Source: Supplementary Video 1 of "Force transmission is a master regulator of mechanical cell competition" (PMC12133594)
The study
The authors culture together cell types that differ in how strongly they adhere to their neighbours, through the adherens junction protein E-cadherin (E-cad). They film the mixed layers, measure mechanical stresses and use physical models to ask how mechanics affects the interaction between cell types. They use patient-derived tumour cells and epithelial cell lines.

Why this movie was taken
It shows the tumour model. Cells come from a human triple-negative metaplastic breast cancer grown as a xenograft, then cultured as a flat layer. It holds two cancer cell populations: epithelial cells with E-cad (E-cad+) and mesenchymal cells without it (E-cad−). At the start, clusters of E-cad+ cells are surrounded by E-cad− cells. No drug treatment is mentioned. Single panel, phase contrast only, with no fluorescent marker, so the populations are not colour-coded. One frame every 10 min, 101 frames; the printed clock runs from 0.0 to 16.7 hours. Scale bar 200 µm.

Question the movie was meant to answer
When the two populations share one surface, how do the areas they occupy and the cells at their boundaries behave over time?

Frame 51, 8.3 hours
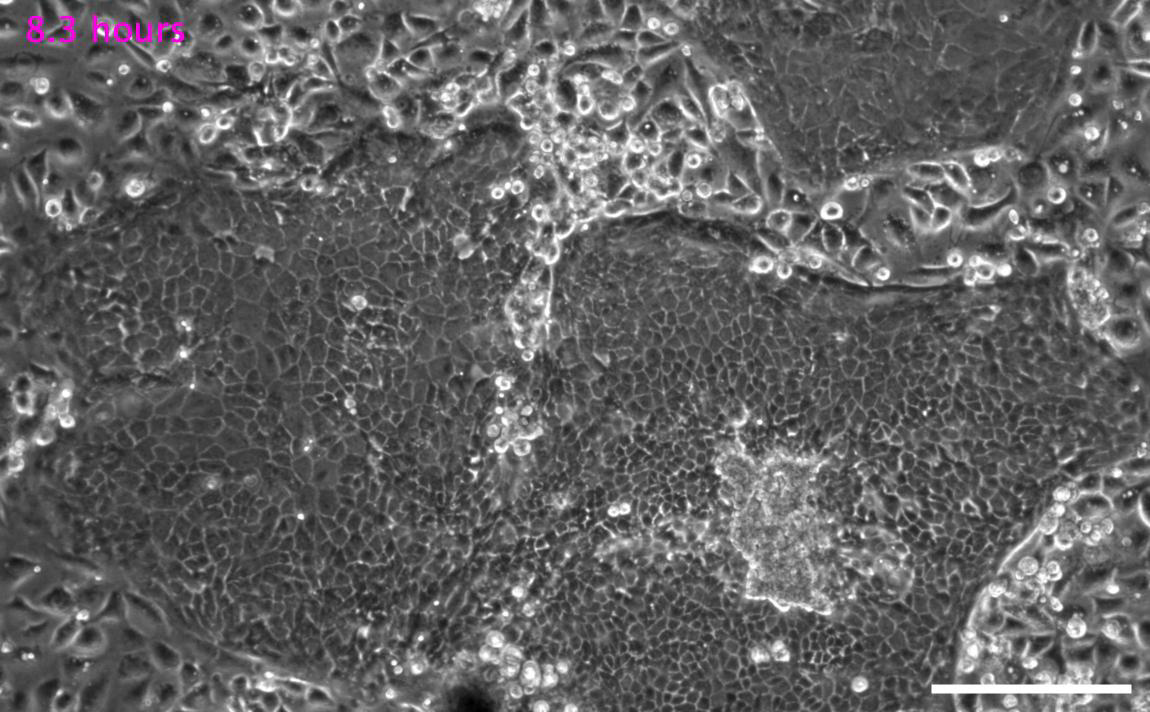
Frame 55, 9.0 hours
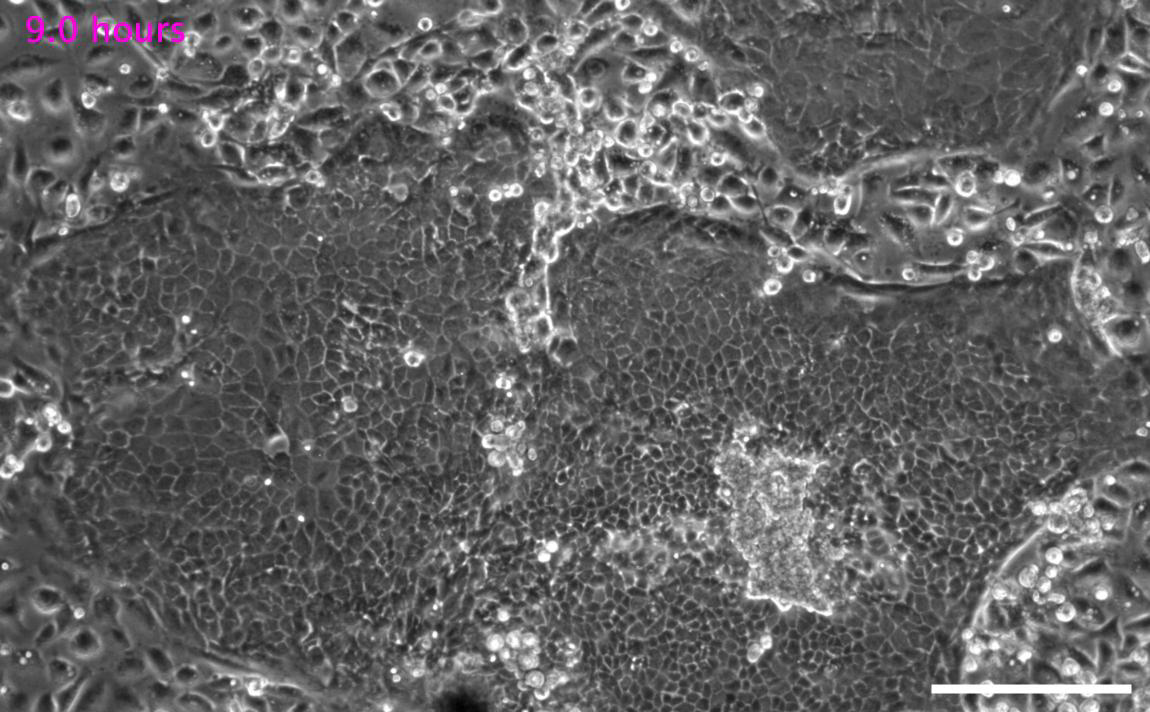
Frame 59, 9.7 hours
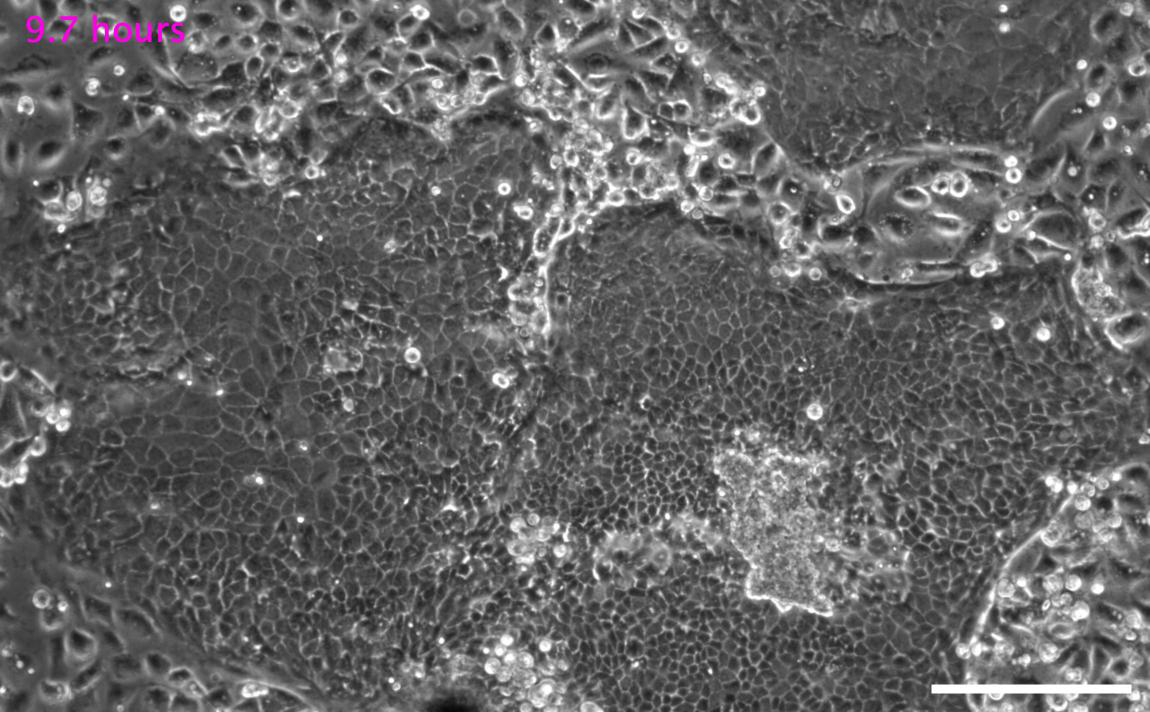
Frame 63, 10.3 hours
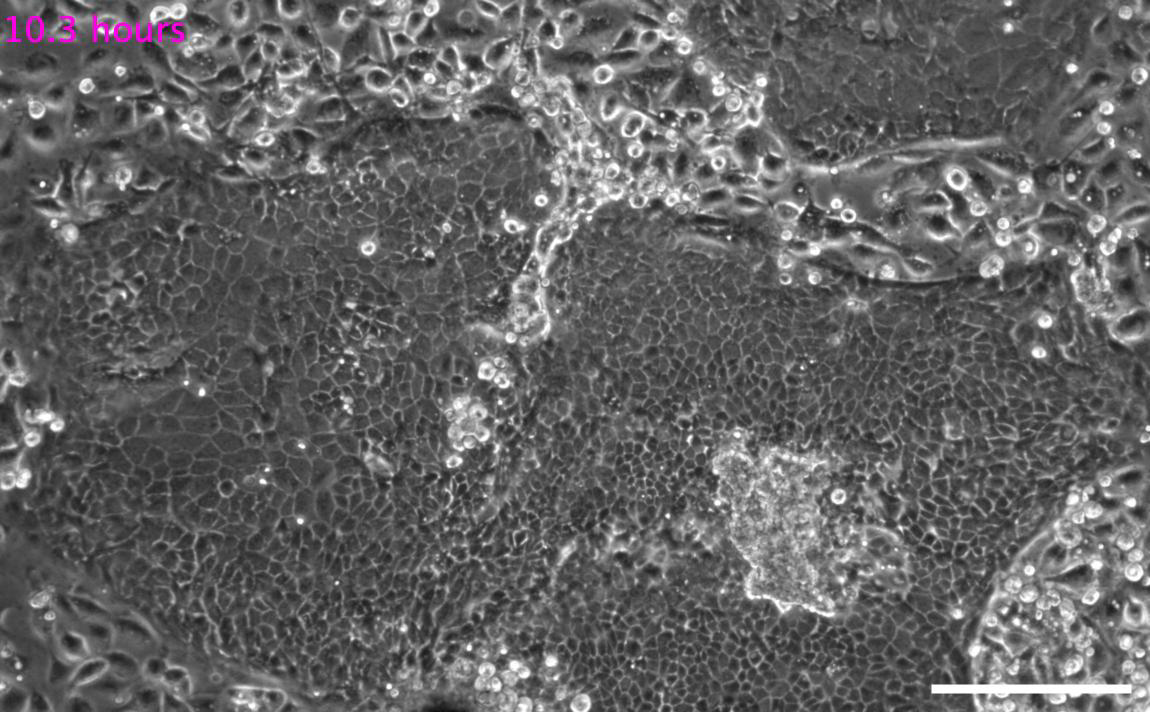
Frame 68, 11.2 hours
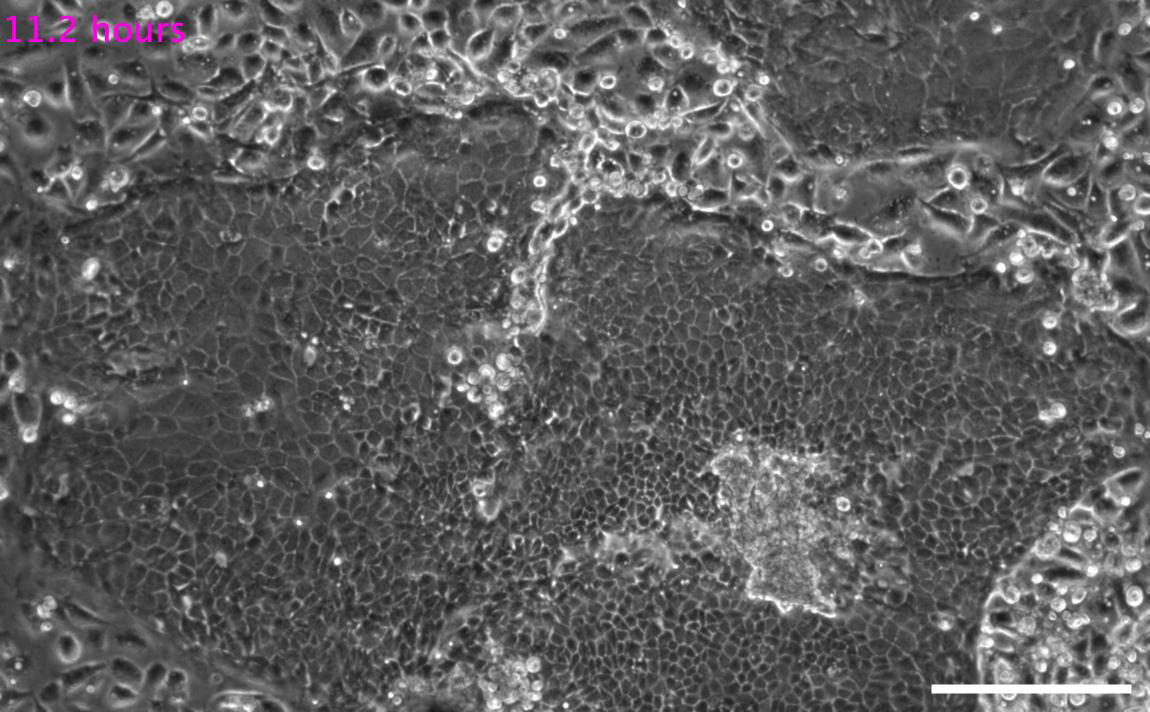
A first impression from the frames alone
One E-cad+ island advances as another retreats across an E-cad- band: competition passed through a mesenchymal cushion. Seen: the lower-right border advances while the third island's lower margin withdraws, and the pocket between is displaced without closing. The third island's surface also looks coarser and more streaked late in the movie. E-cad- cells form long straight cords along its corner. Inference: the band may pass pressure to the third island, the cords may tug it, or the third island may be contracting on its own. Having E-cad is then not enough to win ground: size, density or neighbours also matter.

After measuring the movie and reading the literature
One tumour-cell island backs away from its neighbour
In one film of mixed breast tumour cells, the edge of one strongly adhering island holds or creeps forward for about 7 hours and then backs away, while a neighbouring island of the same type keeps advancing towards it across a strip of weakly adhering cells; what causes the reversal is untested.

The cause is untested, and this is one event in one pair of islands in one movie. No other movie opened has the geometry, so neither repetition nor a threshold distance can be claimed.

What is seen is solid. For about 40 frames the lower-right E-cad+ island advances on the third island while the strip of E-cad- cells between them narrows, and the third island's lower margin holds or creeps forward. At frames 37-43 (6-7 h) it reverses, then retreats 30-60 µm by the end. All five traced positions break in that window, two of them strongly, and tissue tracked inside the margin reverses too. Drift cannot do this. The pocket moves without closing. Retreat is rare here: of 13 E-cad+ margin sites away from this corner none retreats, and two of those are unclear.

Does the advancing island push the other through a mesenchymal cushion? In favour, the gap narrows first, the cells nearest the margin move first, and at x=860-880 the gap never reopens. Against, the advancing border changes at none of the five positions when the reversal comes, and the margins share no consistent lag. The gap reopens at the corner, and the pocket thins into flat or bare ground. The third island's left flank also retreats, later, with no island facing it, which partly meets the reader's refutation test. I lean to a local retraction of a tensile corner (about 40%) over a push (25%) or tugging by E-cad- cords (18%), which are clearest after the reversal. Later retreat of the left flank, and rounding and debris at the corner, leave the trigger open. Compaction and a density difference are not established, because the third island segmented poorly.

The source paper draws this retreat without comment in what I read: Fig. 1b appears to be this field rotated, its final outline inside the starting one on this side. Its stress map shows strong tension across this island, and Supplementary Fig. 3 shows high traction under E-cad+ islands and softer E-cad- cells, none of it timed to the reversal. The passages read describe expansion of E-cad+ clusters only, and the other supplementary tumour panels show single islands. Displacement of one epithelial sheet by a denser or wider one in direct contact is established (PMC9276766). What is left as new is one delayed reversal across a living E-cad- band. Stress maps through frames 35-55, cutting the band or corner, and a survey of facing island pairs would decide it.

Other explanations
1. Push through the E-cad- band (about 25%). For: the border closes the gap for 40 frames before the third margin yields; both then move the same way; the gap at x=860-880 never reopens; mean E-cad- stress is compressive in the paper; 0 of 13 other margin sites retreat, and the pocket side is the only one facing an advancing island closely. Against: margin speeds have no consistent correlation or lag (r -0.44 to +0.31 at zero lag; +0.82 only at x=860, 10-frame lag); the corner gap reopens; the pocket thins out; the left flank retreats with no island facing it, which partly meets the reader's own refutation test; E-cad- cells are several times softer than E-cad+ cells (Supplementary Fig. 3b).
2. Cords or E-cad- cells tugging or migrating against the corner (about 18%). For: long straight cells lie along the margin from about f60; it would act on both flanks. Against: they are clearest after the reversal, and force cannot be read from phase contrast.
3. Whole-island drift or pull from outside the frame (about 14%). For: the interior moves up at about 3 µm/h before the reversal and the island's top is out of view. Against: deep motion slows as the edge speeds up.
4. Drift, focus or lamella visibility (about 3%). Against: tissue velocity agrees with the traces, and regions diverge.

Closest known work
PMC12133594 (source, passages and figures opened): same field, retreat drawn in Fig. 1b, not discussed in what I read. PMC9276766 (opened, passages read) is the nearest independent paper: in colliding sheets of one cell type, wider or denser tissue displaces narrower or less dense tissue down density gradients, in a myosin-dependent way. Same: one epithelial domain gains while another loses. Differs: direct contact there; a living E-cad- band and a delayed reversal here. Left as new: only that delayed reversal, n = 1. It also cites Ras-mismatch collisions and post-collision deformation waves (primary papers not opened). PMC11378474 (abstract only): epithelial wetting and de-wetting, no two-island geometry.

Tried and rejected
Drift as the cause: rejected. Coupling of the two margins' speeds: no consistent correlation or lag. Matching change in the advancing border: 0 of 5 columns. Retreat only where an island faces: not upheld, since both left-flank sites retreat. Automatic E-cad+ outlines: too noisy in the main movie. Cell size by watershed: third island about 250-265 px2 per cell against 204-215 near the facing border and 172-183 deeper; overlays are fair in the lower island and poor in the third, so density is only suggestive; third-edge size 250±30 to 231±7 px2 does not establish compaction. First PIV attempt failed on a software argument.

